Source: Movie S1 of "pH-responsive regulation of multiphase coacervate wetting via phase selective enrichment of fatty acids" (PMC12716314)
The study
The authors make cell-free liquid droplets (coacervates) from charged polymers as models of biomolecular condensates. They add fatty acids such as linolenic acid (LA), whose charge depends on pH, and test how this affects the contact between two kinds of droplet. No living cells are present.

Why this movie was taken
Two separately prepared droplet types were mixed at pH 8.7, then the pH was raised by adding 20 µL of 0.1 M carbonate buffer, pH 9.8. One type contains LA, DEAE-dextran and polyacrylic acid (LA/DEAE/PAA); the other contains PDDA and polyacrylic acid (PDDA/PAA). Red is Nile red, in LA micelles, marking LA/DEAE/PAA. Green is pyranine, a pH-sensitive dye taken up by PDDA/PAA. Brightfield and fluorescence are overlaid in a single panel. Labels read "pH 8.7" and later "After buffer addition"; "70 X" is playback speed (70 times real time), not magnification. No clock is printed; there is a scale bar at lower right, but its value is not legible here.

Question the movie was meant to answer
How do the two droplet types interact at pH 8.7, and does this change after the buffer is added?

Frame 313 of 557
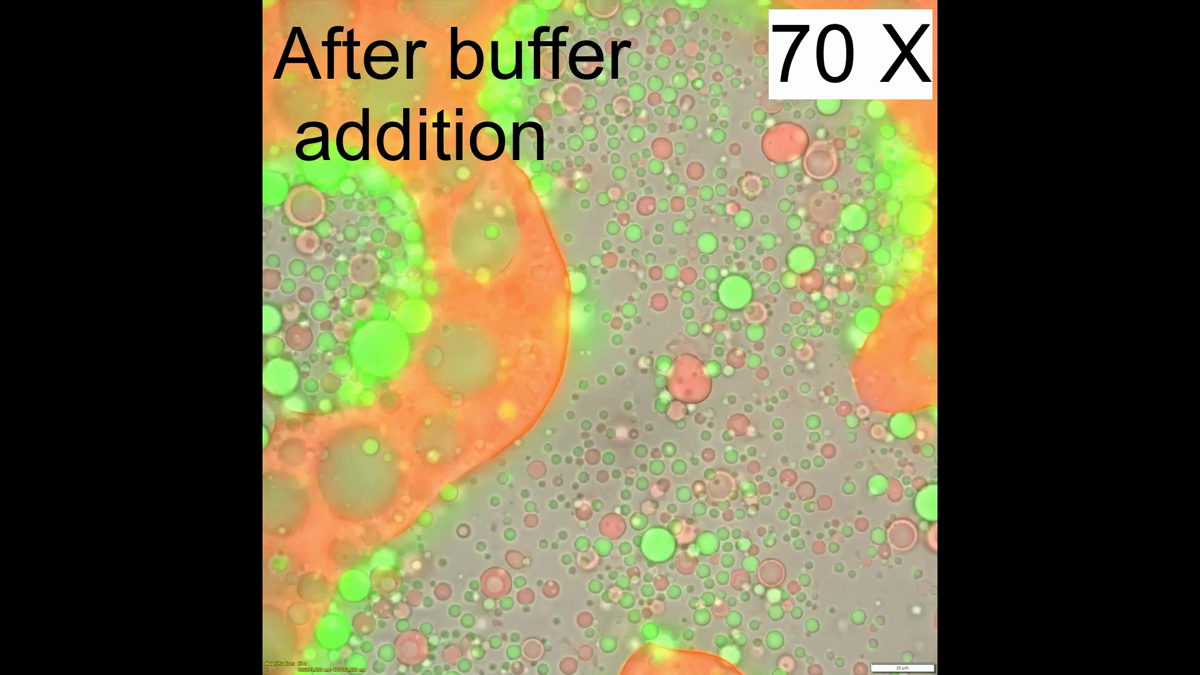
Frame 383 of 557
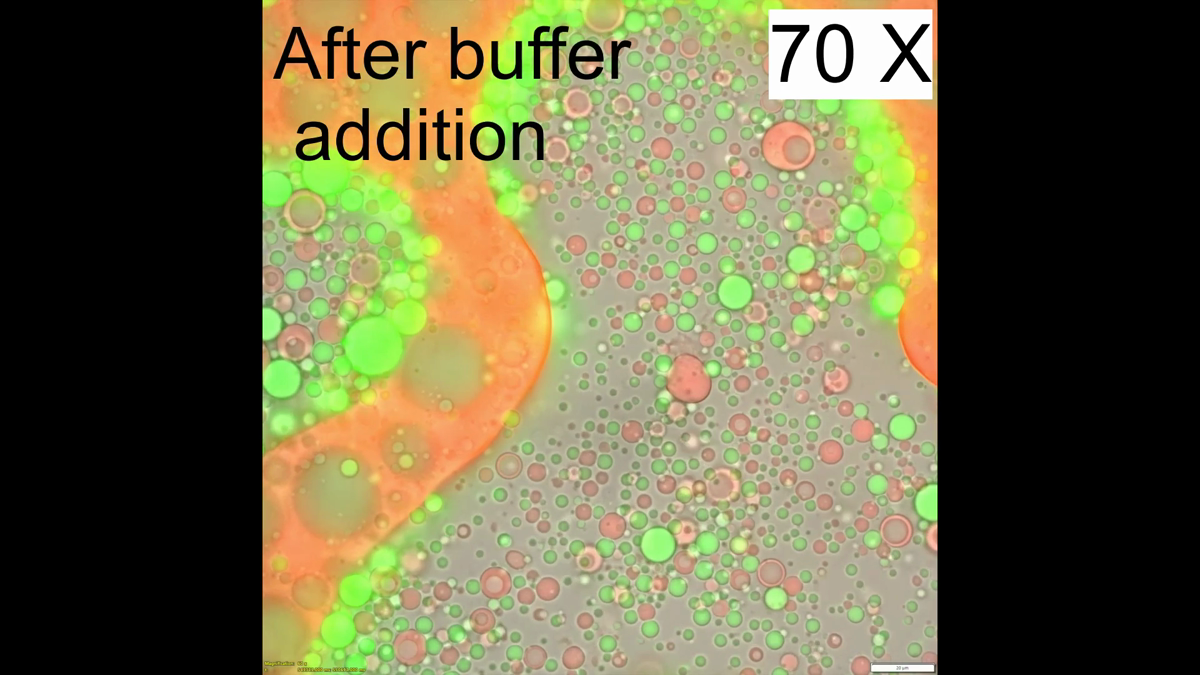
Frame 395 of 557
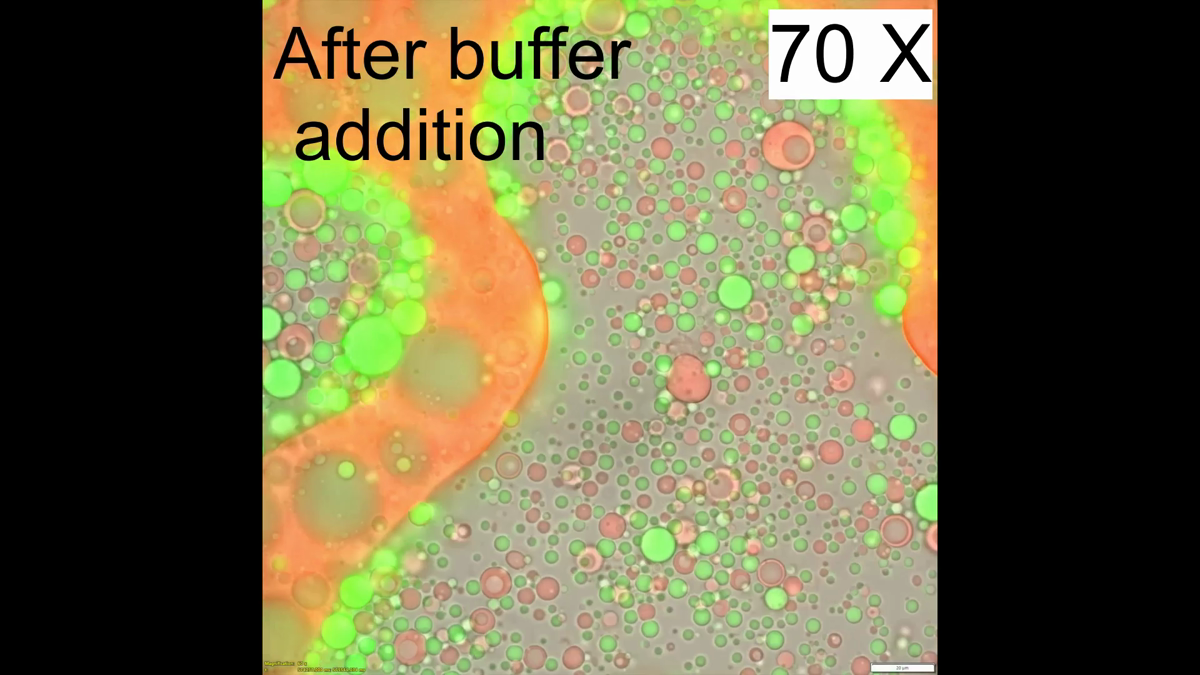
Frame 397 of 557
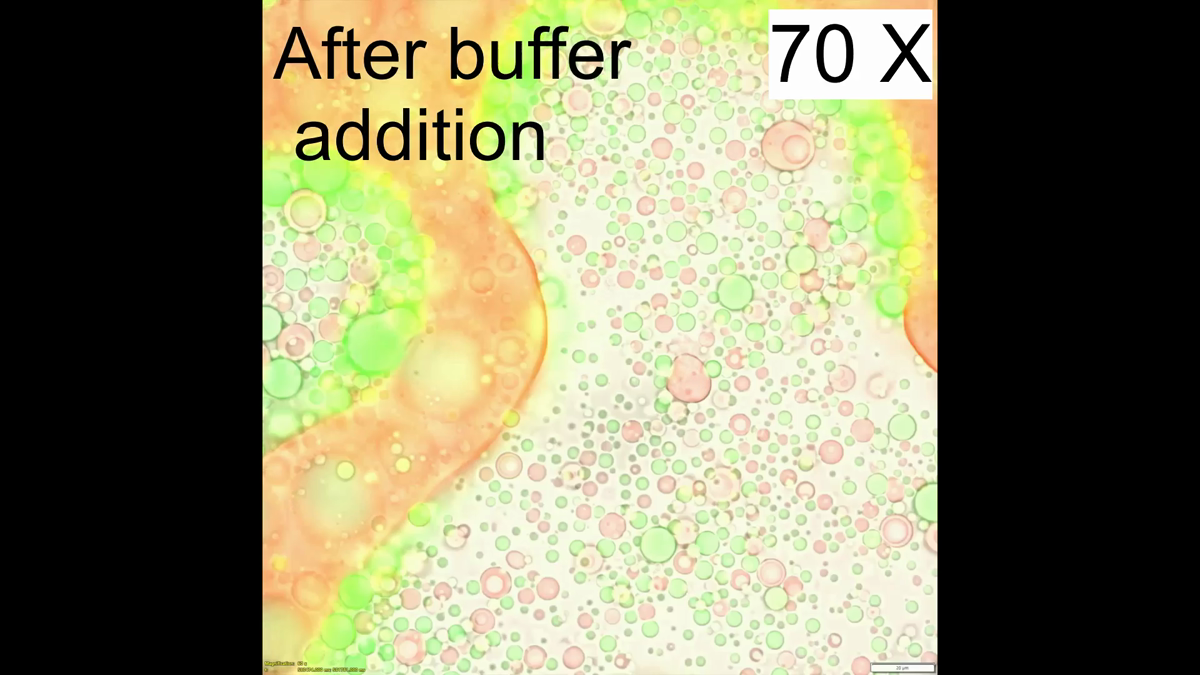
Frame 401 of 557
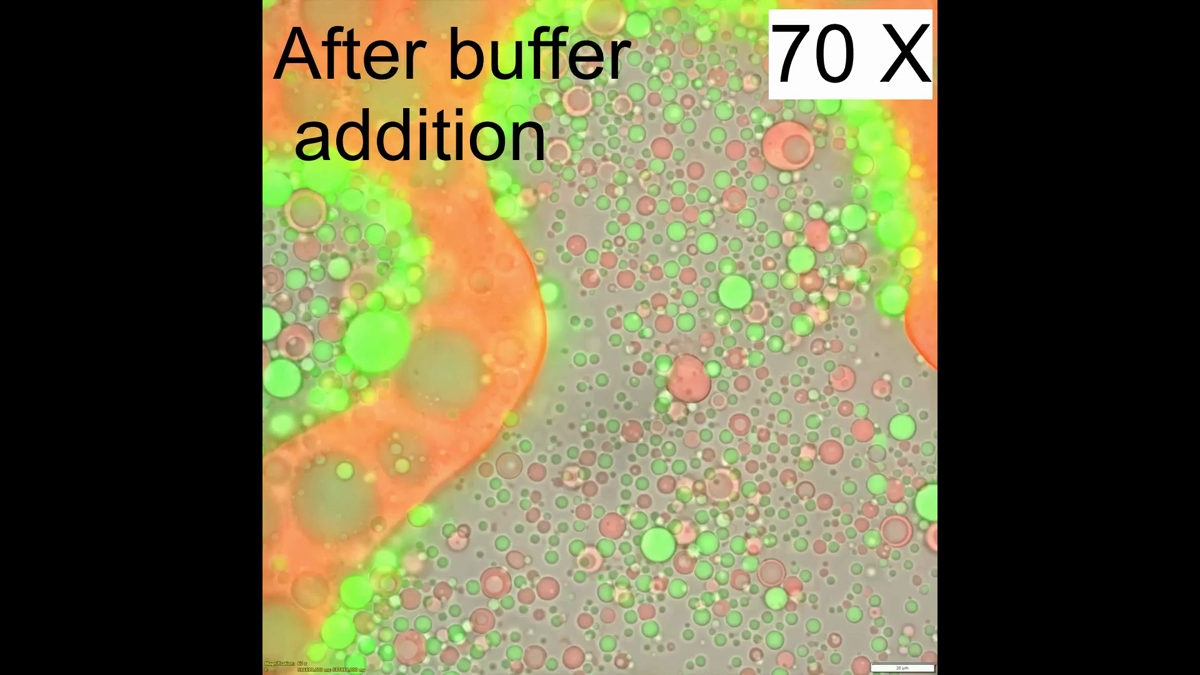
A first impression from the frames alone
A collapsing vacuole wraps its PDDA/PAA droplets in LA, and LA then gives them up at the lake border. Seen: up to frame 313 the PDDA/PAA droplets sit in or on the wall of a water vacuole. At 318 the vacuole is gone and four droplets lie in a row with Nile red overlapping them. By 334 they have become two. By 366-382 both have reached the left lake border. Inference: this is an accidental re-engulfment test after buffer. Droplets suddenly surrounded by LA do not stay enclosed but reach the LA-water border within roughly 1.5-2 min. It also means that some 'emergence' may start from droplets held at an internal water interface rather than droplets embedded in LA, so the water route matters when judging dewetting. Flow from the contracting band could carry them without any change in wetting.

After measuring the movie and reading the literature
Vacuole collapse strands droplets that then reach water
When one water pocket inside a synthetic liquid suddenly collapsed, its small droplets were left overlapping that liquid, merged into two, and over a minute later moved quickly to the nearby water border, a sequence followed to the end in only one of eight collapses checked.

Two tests that the finding needs could not be run: a z-stack to show that LA wrapped the droplets, and inert tracers or a pH 8.7 counterpart to show why they left. The call limit was also reached. Engulfment and cause are therefore untested.

What is seen is real, in one event. A water vacuole in the left LA body, with green droplets in or on its wall, is intact at frame 313 and gone at 316, one acquired image later. Five droplet bodies remain and become two by 325, slightly earlier than the first reader said. They drift with LA until about 349, then both accelerate. At 352 they move 6.5-6.9 px per acquired image relative to LA, whose own flow is 1.1-1.3. The leader reaches the left lake by about 361-364, the second at about 370-385. Flow alone explains the drift but not the approach.

Several measurements cut against a strong reading. The second droplet is still yellow on the rim at 388, so it reached the border without clearly leaving LA. Red is near its display ceiling, and the authors say enclosed droplets lack red, whereas these keep it. They may lie above or below LA. Among 257 comparison steps by other inclusions, nine were also fast, all near a lake and not all toward it. The linker lost the pair for three images and could miss other fast steps. 

The sequence is not general. Of eight collapses inspected in this movie, three left droplets overlapping LA, two showed merger, and one showed the measured fast exit. At 541-550 the droplet simply fades. None of three other movies shows the full sequence.

My preferred explanation is capillary pull at a nearby water interface or residual water path. The speed, about 0.35 um/s if playback is 30 fps, is below the limit set by the paper's viscosity-to-tension ratio; this shows feasibility only.

That some droplets leave by way of an internal water pocket is directly visible in one droplet in Movie S3 and Fig. 3b, captioned simply as dewetting. The text reports vacuolisation with dewetting but not stranding, merger or delay. Figure E shows this field too sparsely. Fig. 4 and the numbered supplementary figures were not opened. Vacuole popping and tension-driven double-emulsion dewetting are known. What remains new is one tracked case of delayed exit after collapse: a useful caution when reading overlap after buffer addition.

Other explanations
1. Carriage by the contracting LA band alone (0.1 for the fast phase). For: fits drift before 349. Against: 7.5 px/step at 352 with LA flow 1.1-1.3. Flow at another depth is untested.
2. Droplets lie above or below LA and slide along that face; overlap is projection (0.4, compatible with capillary drive). For: widefield; Note S2 says an enclosed droplet lacks red, yet these show full red. Against: nothing decisive.
3. A residual water channel from the drained vacuole guides or carries them (0.3, overlaps with the best explanation). For: a paler wedge toward the left lake at 316-349, though this may be out-of-focus pyranine glow. Against: no channel outline, and a delay of about 80 s.
4. Splice, focus or brightness artefact (0.02). For: brightness dips at 352 and 361 fall in the fast phase. Against: displacement is continuous at undipped images (349, 355, 358, 364) and a lake feature moved under 1 px over 322-388.

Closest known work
Nearest: PMC12716314 (opened, source). Fig. 3b/Movie S3: droplet in a vacuole, collapse, droplet outside in about 11 s. Same: water-pocket route out. Left as new: several droplets merging, over a minute of overlap with LA, and late fast movement, in one event.
PMC10275875 (opened, passages): vacuoles in DNA droplets pop at the droplet interface and deflate rapidly. Same: sudden drainage. Different: no second condensate in the passages read.
PMC6189964 (opened, passages): double-emulsion dewetting driven by three interfacial tensions against viscosity. Same: proposed drive. Different: model, single inner droplet, no vacuole.
PMC12232295 (search opening only): interfacial protein controls multiphase coacervate wetting; collapse not mentioned there.

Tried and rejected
Pure advection: rejected by flow subtraction at 352 and after, not before 349. Red intensity as proof of enclosure: rejected, near ceiling. 
Repeats in S1, by eye: 175 stranded overlap, droplets later fade near other vacuoles; 235 stranded and merged by about 247, nearer the border by 277; 226 and 463 beside a lake, droplets at or near the rim soon after; 154 and 196 no stranded droplets seen; 541-550 shrinks over about three images and its droplet fades. Thirteen further a check detections were not inspected individually, and vacuoles below its size cut-off were not sought. About 207 is two vacuoles merging. 
My automatic cavity measure on S3 failed because the ring was open at threshold; S3 is read from frames and its printed clock.

